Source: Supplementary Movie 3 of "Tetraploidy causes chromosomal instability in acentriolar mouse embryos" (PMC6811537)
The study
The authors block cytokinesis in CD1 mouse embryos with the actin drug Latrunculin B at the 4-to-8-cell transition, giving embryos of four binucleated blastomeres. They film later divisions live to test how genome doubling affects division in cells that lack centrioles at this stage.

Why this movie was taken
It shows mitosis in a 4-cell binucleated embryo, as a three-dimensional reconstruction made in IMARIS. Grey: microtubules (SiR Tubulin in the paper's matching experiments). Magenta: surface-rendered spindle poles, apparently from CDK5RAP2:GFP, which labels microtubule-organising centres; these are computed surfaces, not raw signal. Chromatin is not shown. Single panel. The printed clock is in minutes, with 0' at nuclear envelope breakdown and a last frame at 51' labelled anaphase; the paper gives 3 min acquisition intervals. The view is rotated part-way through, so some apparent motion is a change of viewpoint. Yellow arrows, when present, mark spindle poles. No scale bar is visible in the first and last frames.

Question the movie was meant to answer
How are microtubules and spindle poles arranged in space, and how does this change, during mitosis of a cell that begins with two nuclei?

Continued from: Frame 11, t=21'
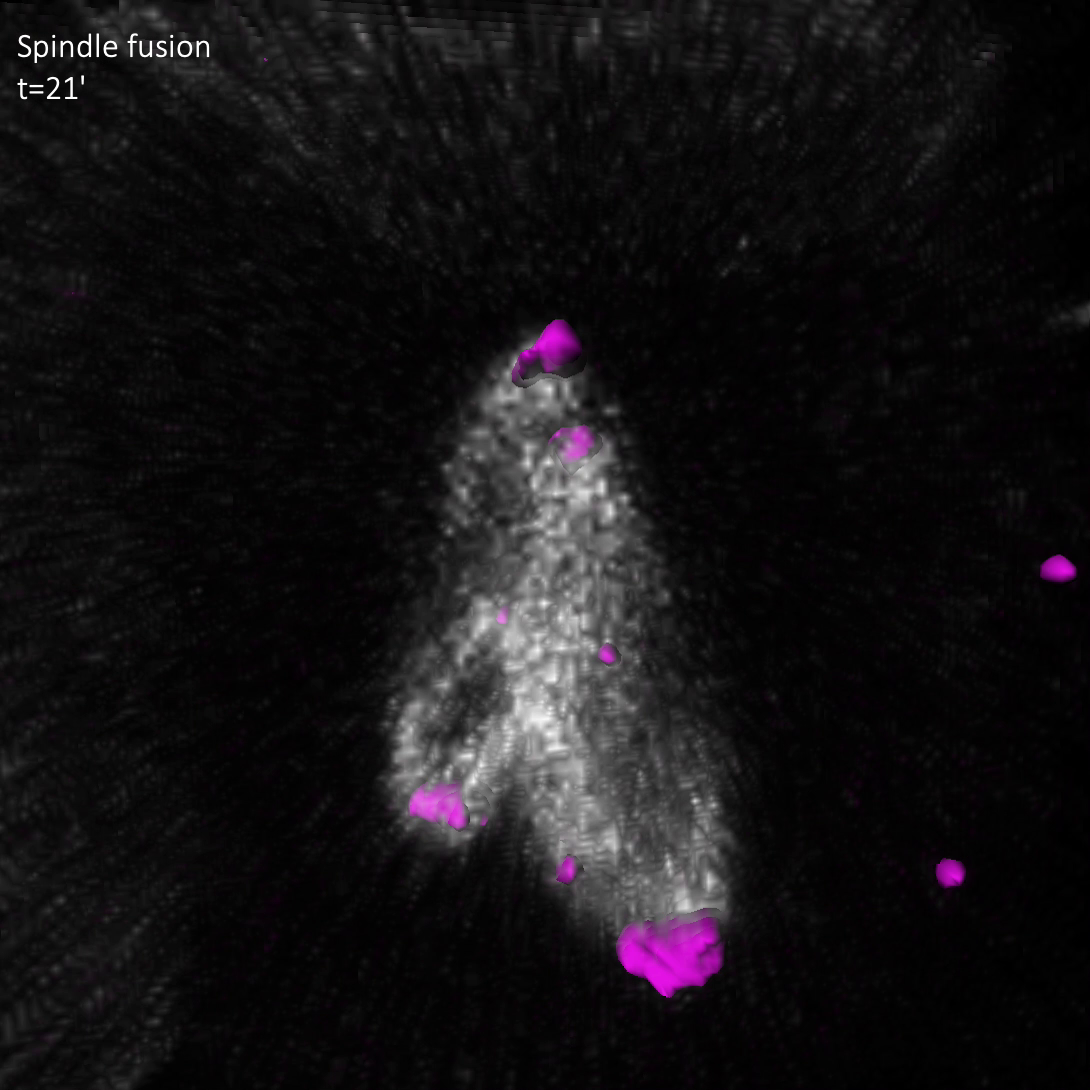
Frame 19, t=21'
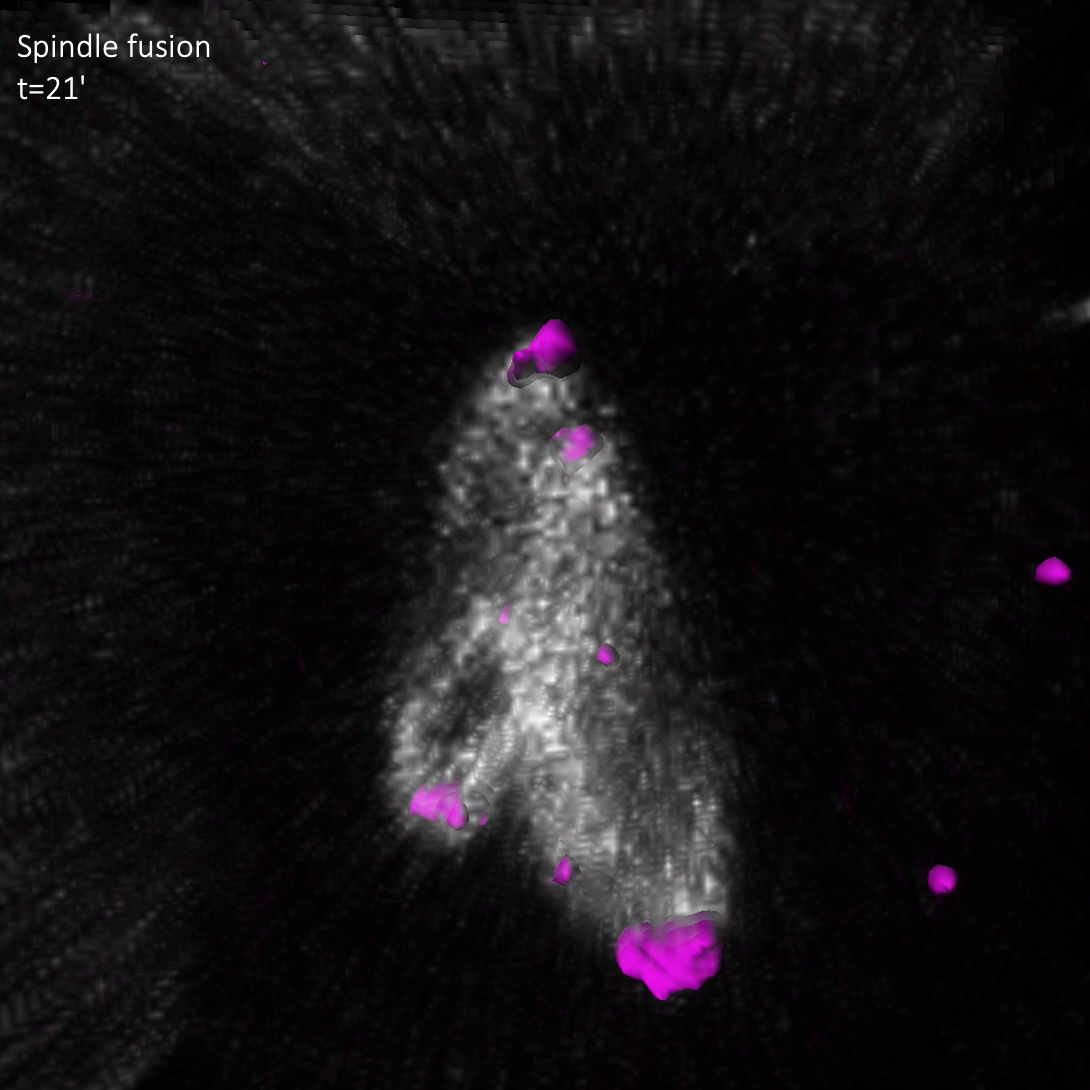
The spindle has not advanced here: the clock stays at 21', and the same moment is being viewed from a slowly turning angle, so none of the small shifts is pole movement, sliding or zippering. The four main CDK5RAP2 poles, the cleft and the tubulin-poor pocket in the shorter arm are all unchanged.

The turn does give a hint of depth. At the converging end, the outer pole shifts sideways while the inner one barely moves, as expected if the two lie at different depths. This supports my caution that their apparent approach was partly projection, and they may be further apart than they look. The split-end poles shift much less relative to each other, so the cleft is probably a real gap between two arms, although the turn is still too small to measure true spacing. The foci outside the spindle shift most, consistent with cytoplasmic MTOCs away from its plane.

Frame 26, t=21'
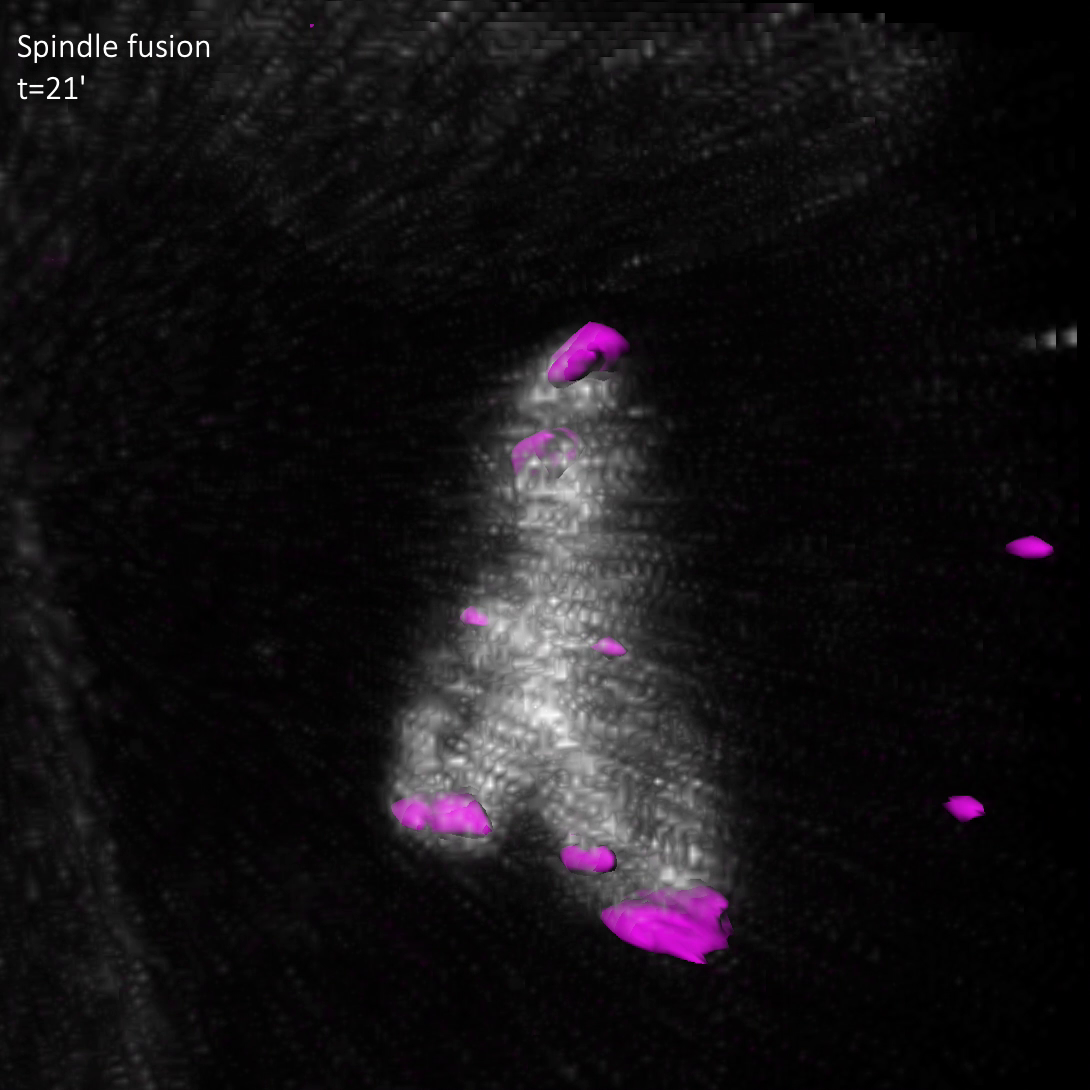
The spindle itself is still paused at 21', but the larger turn shows how its four poles are arranged in space. At the converging end, the inner CDK5RAP2 pole crosses from one side of the outer one to the other and becomes veiled by microtubules, so the two lie at different depths. They have therefore drawn near each other without fusing, and a single microtubule mass links them.

At the split end, the two largest poles stay widely separated from this angle too, which confirms two distinct arms. The cleft looks shallower and the tubulin-poor pocket nearly closes as microtubules overlap along the line of sight. My pocket between maturing bundles may thus be a gap between bands at different depths rather than an enclosed space.

The overall picture is one shared body with four unmerged poles, as expected if lateral microtubule joining outpaces pole clustering. The foci widen along a common direction as the view turns, probably from poorer depth resolution, so their apparent enlargement is not MTOC growth.

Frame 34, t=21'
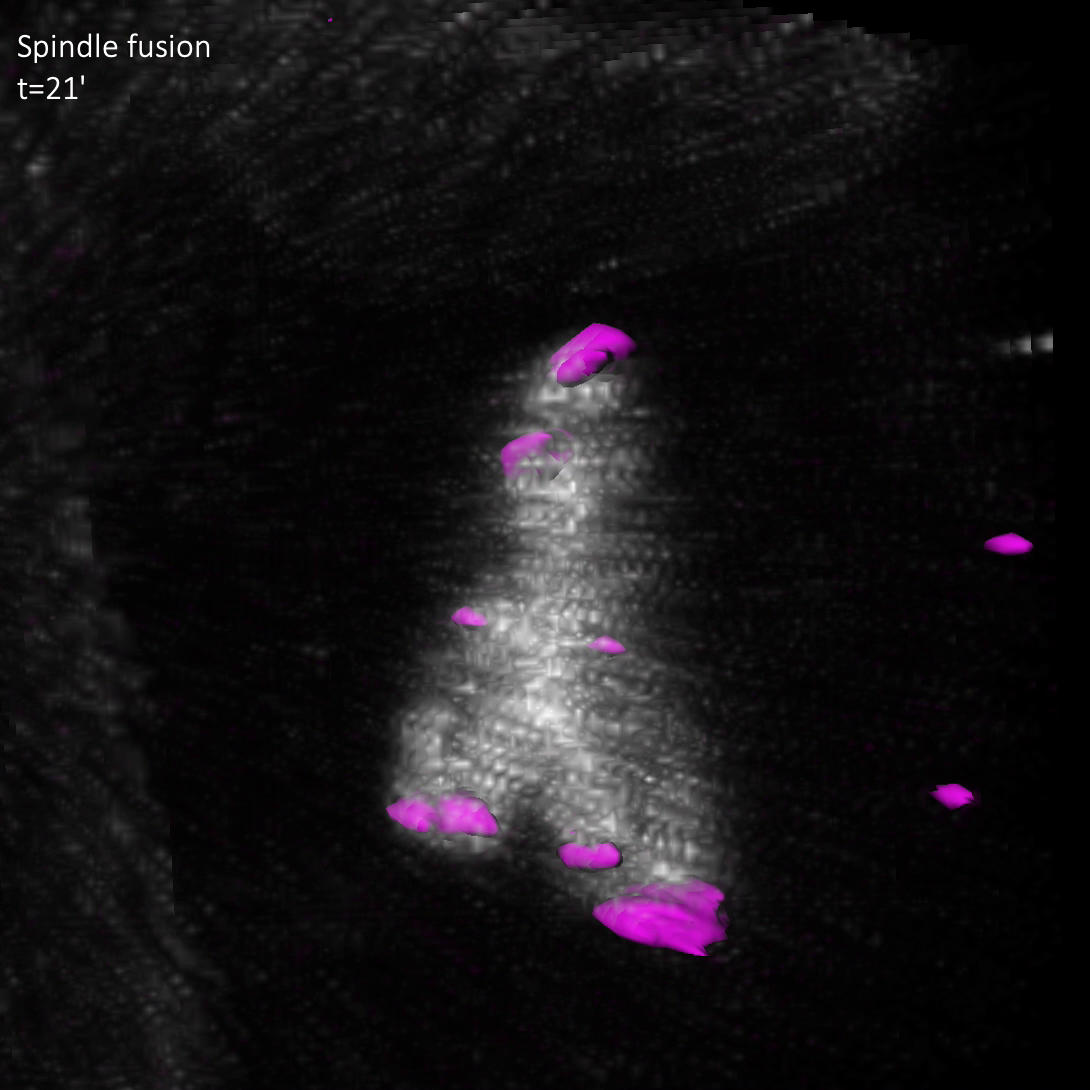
The spindle is still held at 21', so nothing here is biological movement; the view turns a little further and then swings partly back. The inner CDK5RAP2 pole at the converging end clears most of its microtubule veil and sits at the flank of the shared body at the widest turn, then slips back under the veil. It is therefore a distinct pole beside the outer one's microtubules, not one absorbed into the outer pole.

The cleft between the two arms stays open throughout, supporting incomplete joining at that end. The tubulin-poor pocket fills in as the angle changes, which favours a gap between bands at different depths. A small CDK5RAP2 focus near the largest pole also stays separate from it. It probably marks a satellite MTOC on that arm, since no array of its own can be made out.

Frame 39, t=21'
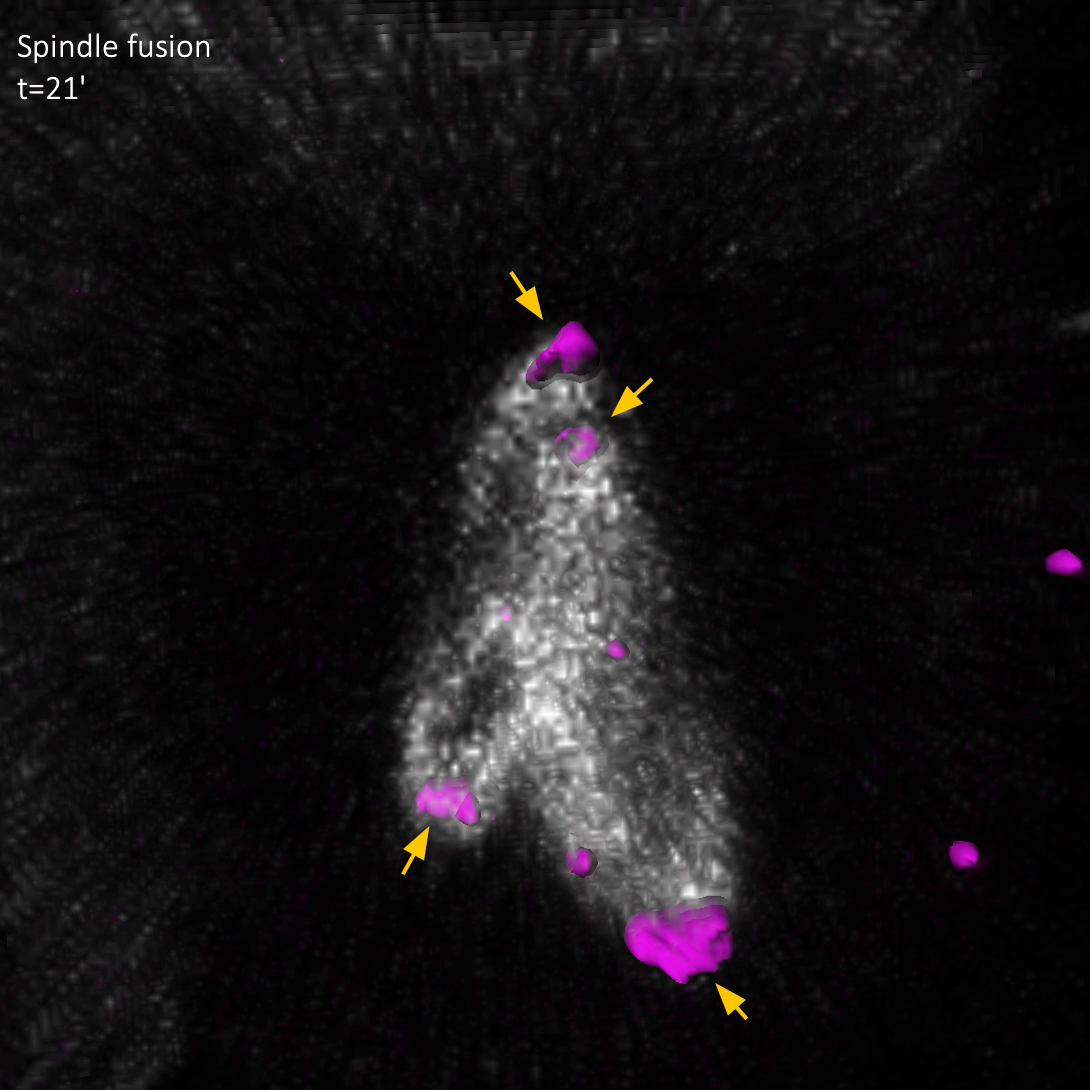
The spindle is still held at 21', so the cell itself has not advanced; the view swings back to roughly its starting angle. The arrows now mark four poles, two at each end, supporting the reading of two nuclear arrays joined side by side through one microtubule body. The small CDK5RAP2 focus on the longer arm and the cytoplasmic foci are unmarked, which fits minor MTOCs that do not act as spindle ends.

CDK5RAP2 bodies become compact again as the view returns, confirming that their widening came from poorer depth resolution. The pocket in the shorter arm reopens, and a dimmer strip below the outer pole separates microtubule bands there too. Joining therefore looks densest in the middle and looser toward the ends. Chromosomes may occupy some of these gaps, but without a chromatin label this is a guess. Whether pole clustering can catch up before anaphase remains open.

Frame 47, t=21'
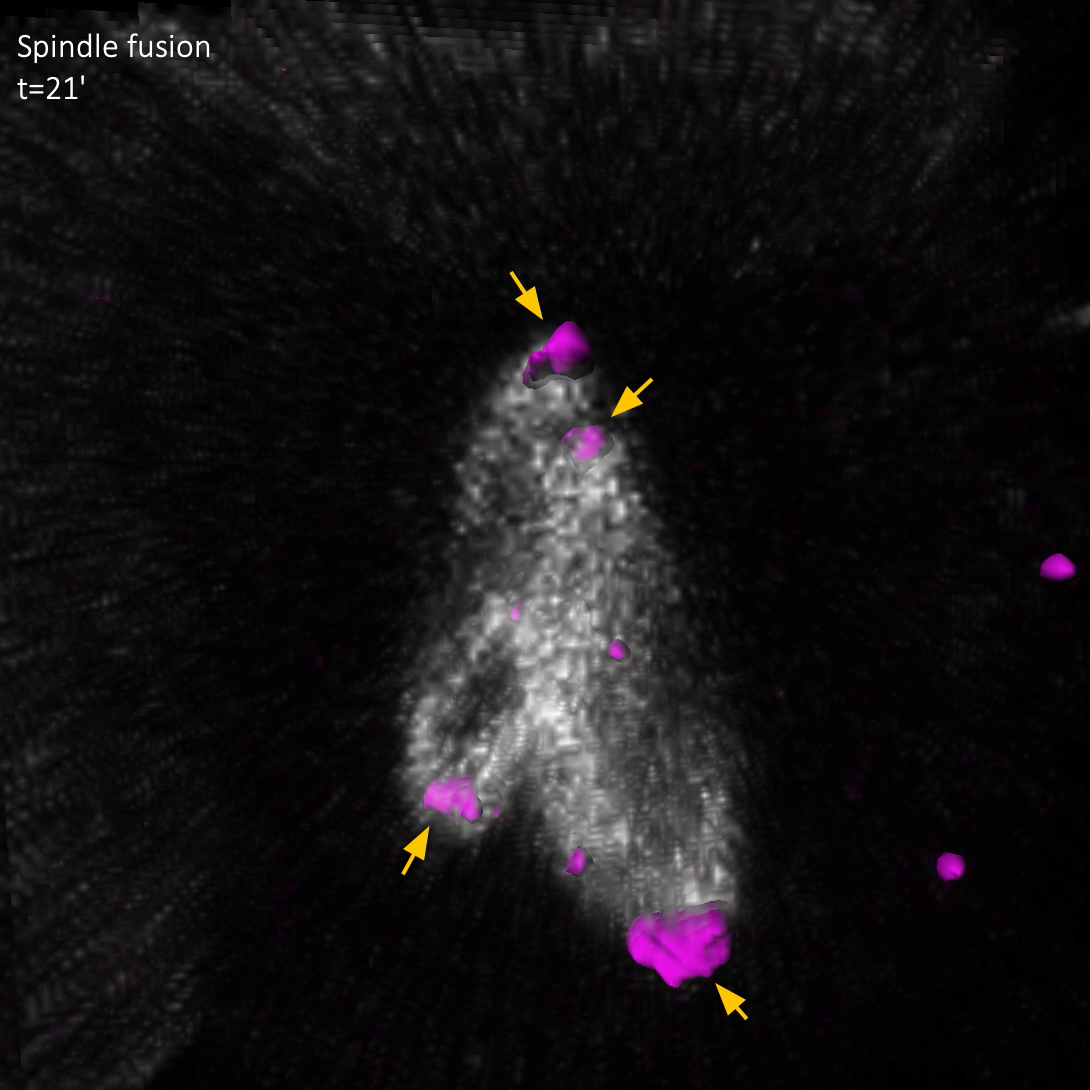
The spindle is still held at 21', so the cell has not advanced: the view only rocks slightly, and the four marked poles neither cluster nor separate.

The tilt completes the picture of depth. The inner pole at the converging end and the pole of the shorter arm shift one way, while the outer pole shifts the other way and the largest pole barely moves. The first two also look veiled by microtubules, so they lie deeper, and the outer and largest poles lie nearer. Taken with the larger turn, these shifts put the two converging-end poles nearly twice as far apart as they look, mostly in depth, whereas the split-end poles are about as far apart as they appear. The tight look of the converging end is therefore largely projection.

Traced back to 6', the outer and shorter-arm poles came from one nuclear territory, and the inner and largest poles from the other. Each array thus runs between the near and the far side of the spindle, in opposite senses. The two are skewed by roughly 35° rather than stacked as flat layers, although they share microtubules through the middle.

The cleft and the tubulin-poor pocket both persist, with microtubule bands bordering the pocket down to the shorter arm's pole. Lateral joining thus remains incomplete at this end.

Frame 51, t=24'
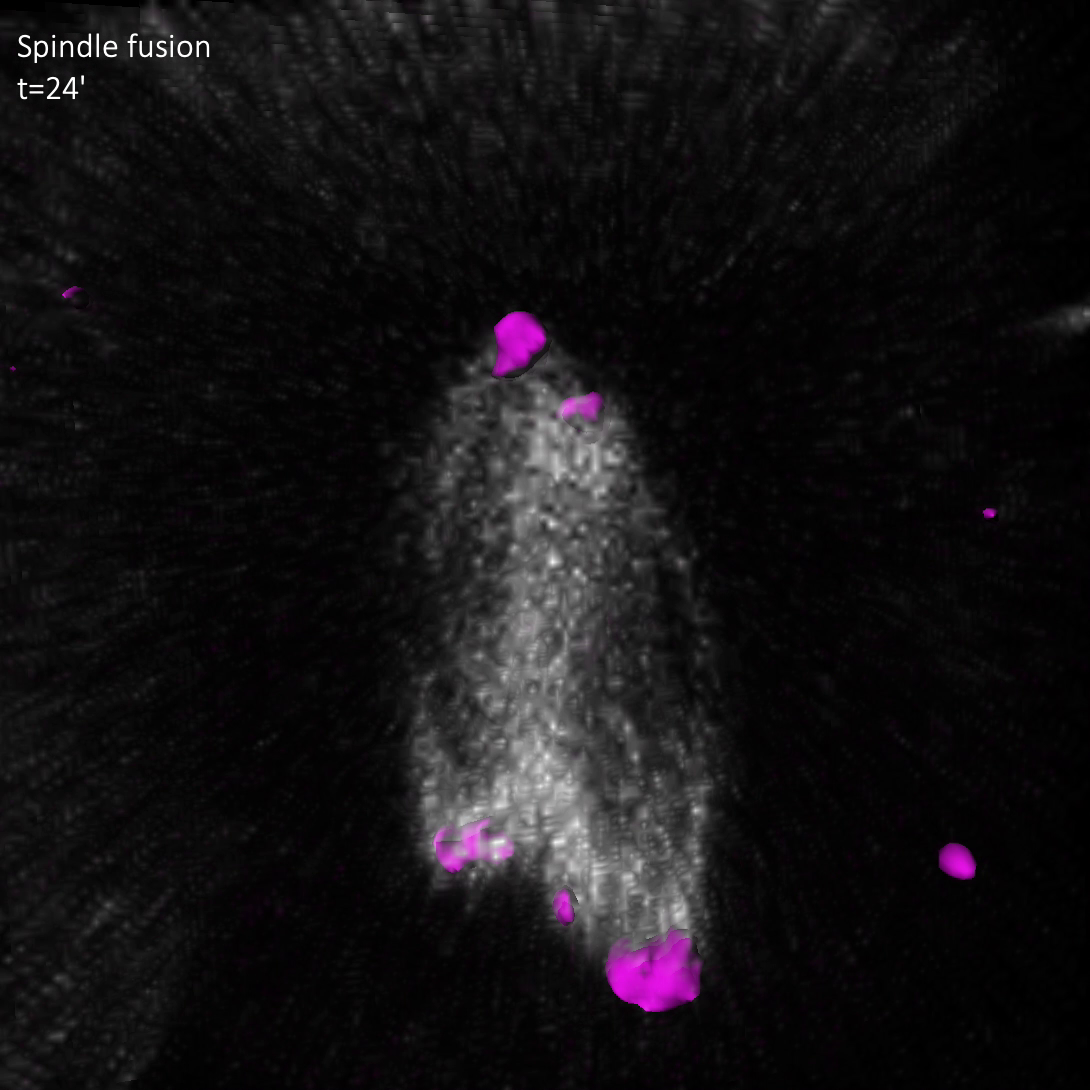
The two nuclear arrays are now joining along almost their whole length, forming one broad, barrel-like spindle. Microtubules fill most of the cleft, which loses about two-thirds of its remaining depth, and the shorter arm's pocket largely fills in. Zippering thus continues at the split end: crosslinkers are probably bundling the arms as their poles gather.

The split-end poles close by about a sixth, and each array lengthens by a similar 8 to 10% from pole to pole. Sliding and polymerisation probably still extend both arrays together, although tilting in depth could contribute.

At the other end, the inner pole moves outward, so that it trails the outer one by about a third less along the spindle, while their spacing barely changes. This weakens my suggestion at 18' that it was losing its role as a spindle end. Four CDK5RAP2 poles remain, so microtubules are still uniting ahead of poles. The split-end satellite focus persists, but the mid-spindle foci are no longer visible.

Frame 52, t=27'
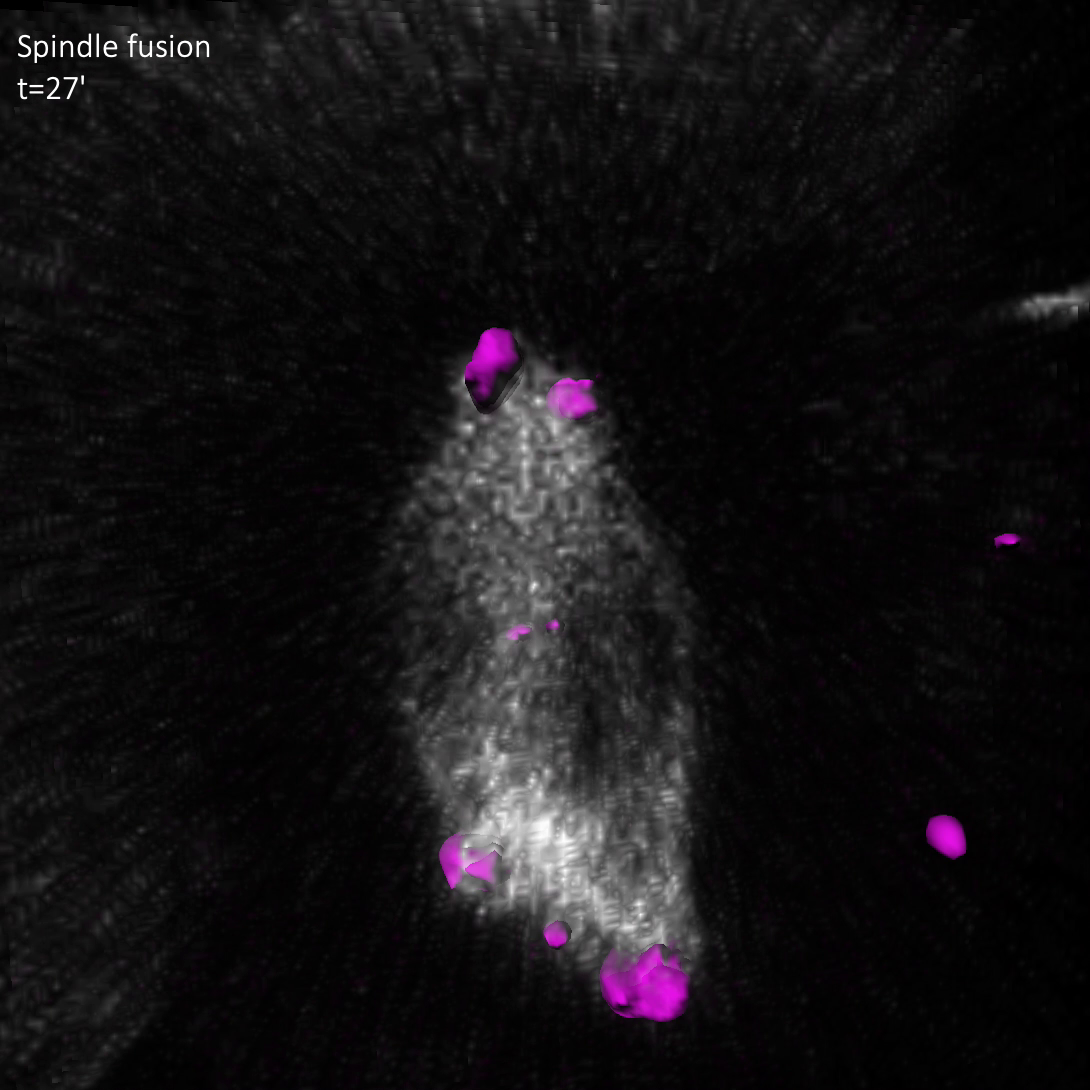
The fused spindle is now evening out into one tapered body, and its elongation is slowing. The cleft at the split end is almost gone: a continuous dense sheet of microtubules spans from the shorter side's pole to the largest pole, as expected if crosslinkers keep zipping the arms together. Those poles close by only about 5%, so microtubule joining still runs well ahead of pole clustering.

The shorter side stops lengthening and the longer side gains only about 4%, while the two converging-end poles sit nearly level at unchanged spacing. The microtubule body as a whole grows by about 1%. Outward sliding may be nearing balance with inward forces, as in a spindle approaching steady length. Four CDK5RAP2 poles persist.

Tubulin is now densest toward the split end, with a dimmer patch near mid-spindle. Chromosomes gathering there could exclude microtubules, but without a chromatin label this is a guess. Two tiny mid-spindle foci reappear, so their absence at 24' was probably a surface-threshold effect rather than MTOC loss.

